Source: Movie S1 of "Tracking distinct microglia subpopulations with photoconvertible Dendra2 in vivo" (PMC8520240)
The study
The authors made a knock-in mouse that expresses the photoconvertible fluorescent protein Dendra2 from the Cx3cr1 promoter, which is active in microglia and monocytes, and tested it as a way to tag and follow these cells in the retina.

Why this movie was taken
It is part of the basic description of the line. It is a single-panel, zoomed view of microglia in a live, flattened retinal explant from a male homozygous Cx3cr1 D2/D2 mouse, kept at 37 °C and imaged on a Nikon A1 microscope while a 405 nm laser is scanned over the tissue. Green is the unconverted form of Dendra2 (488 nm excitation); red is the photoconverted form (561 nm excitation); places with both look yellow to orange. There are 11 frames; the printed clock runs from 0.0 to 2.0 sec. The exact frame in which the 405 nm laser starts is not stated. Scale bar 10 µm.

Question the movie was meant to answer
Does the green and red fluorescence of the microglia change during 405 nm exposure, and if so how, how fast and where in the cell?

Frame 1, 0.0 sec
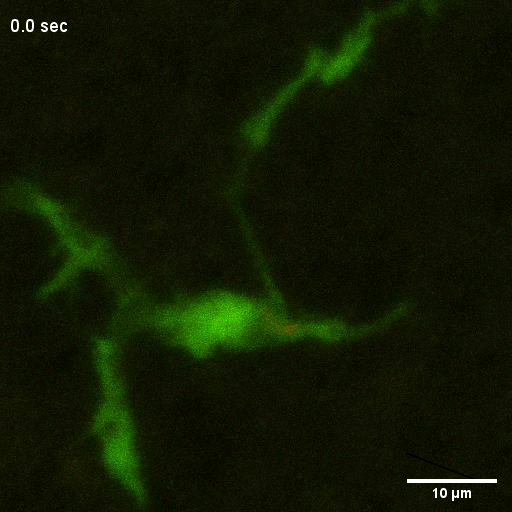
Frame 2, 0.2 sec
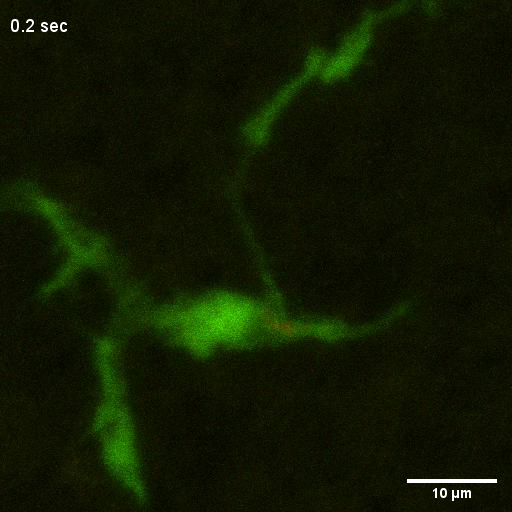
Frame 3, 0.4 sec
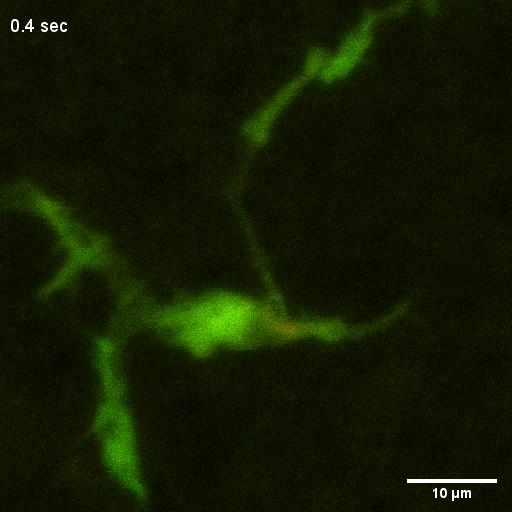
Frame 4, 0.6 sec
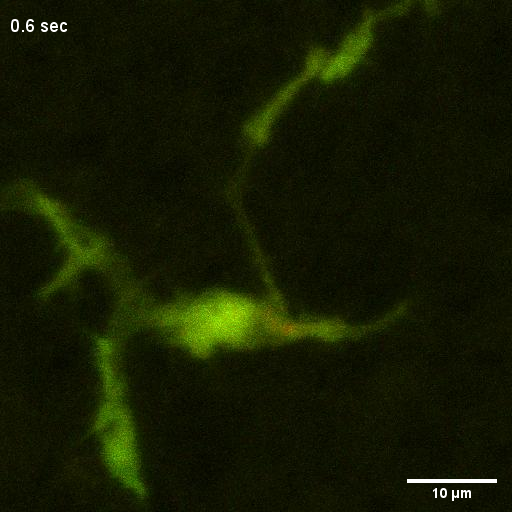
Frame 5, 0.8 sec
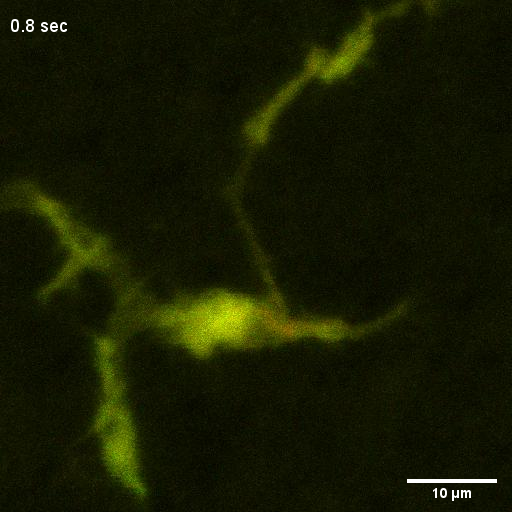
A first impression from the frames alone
Unconverted Dendra2 brightens in one step when conversion starts. Seen: as converted signal first appears, unconverted signal rises about 13-15% in soma and most processes rather than falling, then stays nearly flat. Established: new protein cannot appear in 0.2 s, and 405 nm light returns switched-off molecules to the bright state in the related mEos4b. Inference: either 488 nm imaging had parked part of the pool in a dark state that 405 nm light empties within a frame, or 405 nm light directly excites the unconverted form. The slight rise in cell-free tissue favours some direct excitation. If dark-state recovery contributes, the pre-conversion brightness understates the Dendra2 present.

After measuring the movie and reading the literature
Violet light briefly brightens green Dendra2 microglia
When the violet laser that turns Dendra2 from green to red comes on, the green glow of the one microglial cell filmed first jumps by about 14% in a single frame; the paper's own graph already shows such a jump, although its movie legend says green falls immediately.

Dendra2 is a green protein that violet light converts irreversibly to red. Green would be expected to fall as red appears. In this movie of one retinal microglial cell it first rises. The cause cannot be tested here: 405 nm is never turned off in view, there is no negative cell, and there are no raw counts.

What is seen. Green in the soma is 120.4 and 120.2 in frames 1-2 and 136.8 in frame 3, where red starts. Net of background the step is 14%, in 45 of 45 tiles of this cell. The frame-to-frame slope is 1.146 for that step and 0.984-0.995 otherwise. Empty tissue gains under one count, so added light there cannot explain 17-20 counts in the soma. Green then declines by about 7% while red keeps rising.

What speaks against. Green and red noise in the decoded file is 0.97 correlated, so noise cannot be assigned to one channel. The in-cell noise slope rises at the step as a gain change would predict, although it keeps rising afterwards with red, and empty-tissue noise rises only a few percent instead of 31%. A gain change is therefore unlikely, not excluded.

The source paper already contains this. Fig. 1E plots green falling under 488 nm alone, jumping about 9% at the arrow '405nm on', then falling again. The text does not discuss it, and the movie legend states the opposite. Fig. 2 has no onset time course.

Two explanations are nearly even. In one, 488 nm imaging parks green molecules in a dark state and 405 nm releases them, as in mEos4b and ASAP indicators; in Fig. 1E the jump restores about a third of the preceding loss. But in the movie no loss is visible before the step (+0.7%). In the other, 405 nm directly excites green Dendra2 during readout; Methods say the lasers were on together in some experiments, and the sustained background step shows extra light. Lower tiles received about half the red conversion in frame 3 but the same green step, so the step is immediate or saturates early; both explanations allow that. I give dark-state recovery 45%, direct excitation 43%, other causes 12%.

Scope: one onset in one cell in one movie, plus one published trace, possibly of another cell. What is left beyond the paper is that the movie contradicts its own legend. The result is correct, already plotted and ordinary.

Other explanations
1) Direct excitation of green Dendra2 by 405 nm, about 43%. For: immediate, sustained, proportional; the sustained background step in both channels shows extra light collected from onset; no pre-step loss in the movie. The step does not track dose: the 8 lowest tiles got about half the red gain in frame 3 (0.12 against 0.22) but the same green step (0.136 against 0.124-0.143). Against: does not by itself account for the step regaining part of a preceding loss in Fig. 1E. The dose test does not separate it from dark-state recovery, which would saturate early. Both may act together.
2) Display or gain change at frame 3, about 7%. For: in-cell noise slope rises by about the same factor. Against: empty-tissue noise does not scale, and the same sign of step is in the authors' separately exported spectral analysis (Fig. 1E).
3) Added background or leak as main cause, about 2%: about one count against 17-20, and not proportional.
4) Focus, motion or saturation, about 2%: no jump in position, all tiles step together.
5) Red bleeding into green, about 1%: red keeps rising while green falls.
6) New protein: excluded by timescale (established knowledge).

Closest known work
Nearest: PMC8520240 (source, opened): same protein and tissue, the step itself plotted in Fig. 1E; it is not discussed. What is left as new is only that the movie shows it across one whole cell and contradicts its legend. PMC10933604 (opened): green mEos4b is switched off at 488 nm and restored at 405 nm; same proposed mechanism, different, purified protein. PMC5987426 (opened): ASAP indicators in cells dim under 470 nm and are restored by 405 nm; different protein. PMC10748491 (opened, passages): photoconversion with photoswitching in a limited set of Kaede-like proteins (IrisFP, mEos4b, LEA named); Dendra2 switching not shown in those passages. PMC4051587 (opened, passages): Dendra2 conversion, blinking and bleaching yields in cells, red-form dark states. PMC4169462 (opened, passages): photoswitching of fluorescent proteins as a FRAP artefact. PMC3630207, PMC3223184, PMC11520947, PMC2838829, PMC2592542, PMC5578180 (opened, passages): Dendra2 or relatives; no green onset step in what I read.

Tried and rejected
Judged unlikely: added background, drift, clipping, red crosstalk. Display gain is disfavoured but not excluded, because compression couples the noise of the two channels. Dose comparison between tiles in frame 3 failed to separate the two main causes: green step against row Spearman 0.02, red step against row -0.37. Search for slow recovery after onset: none, frames 3-4 fall by 1.7%. Fig. 1E data were not available as numbers and were read by eye. The printed clock could not be reconciled with ~1 s scans in Methods, so no rates are claimed.

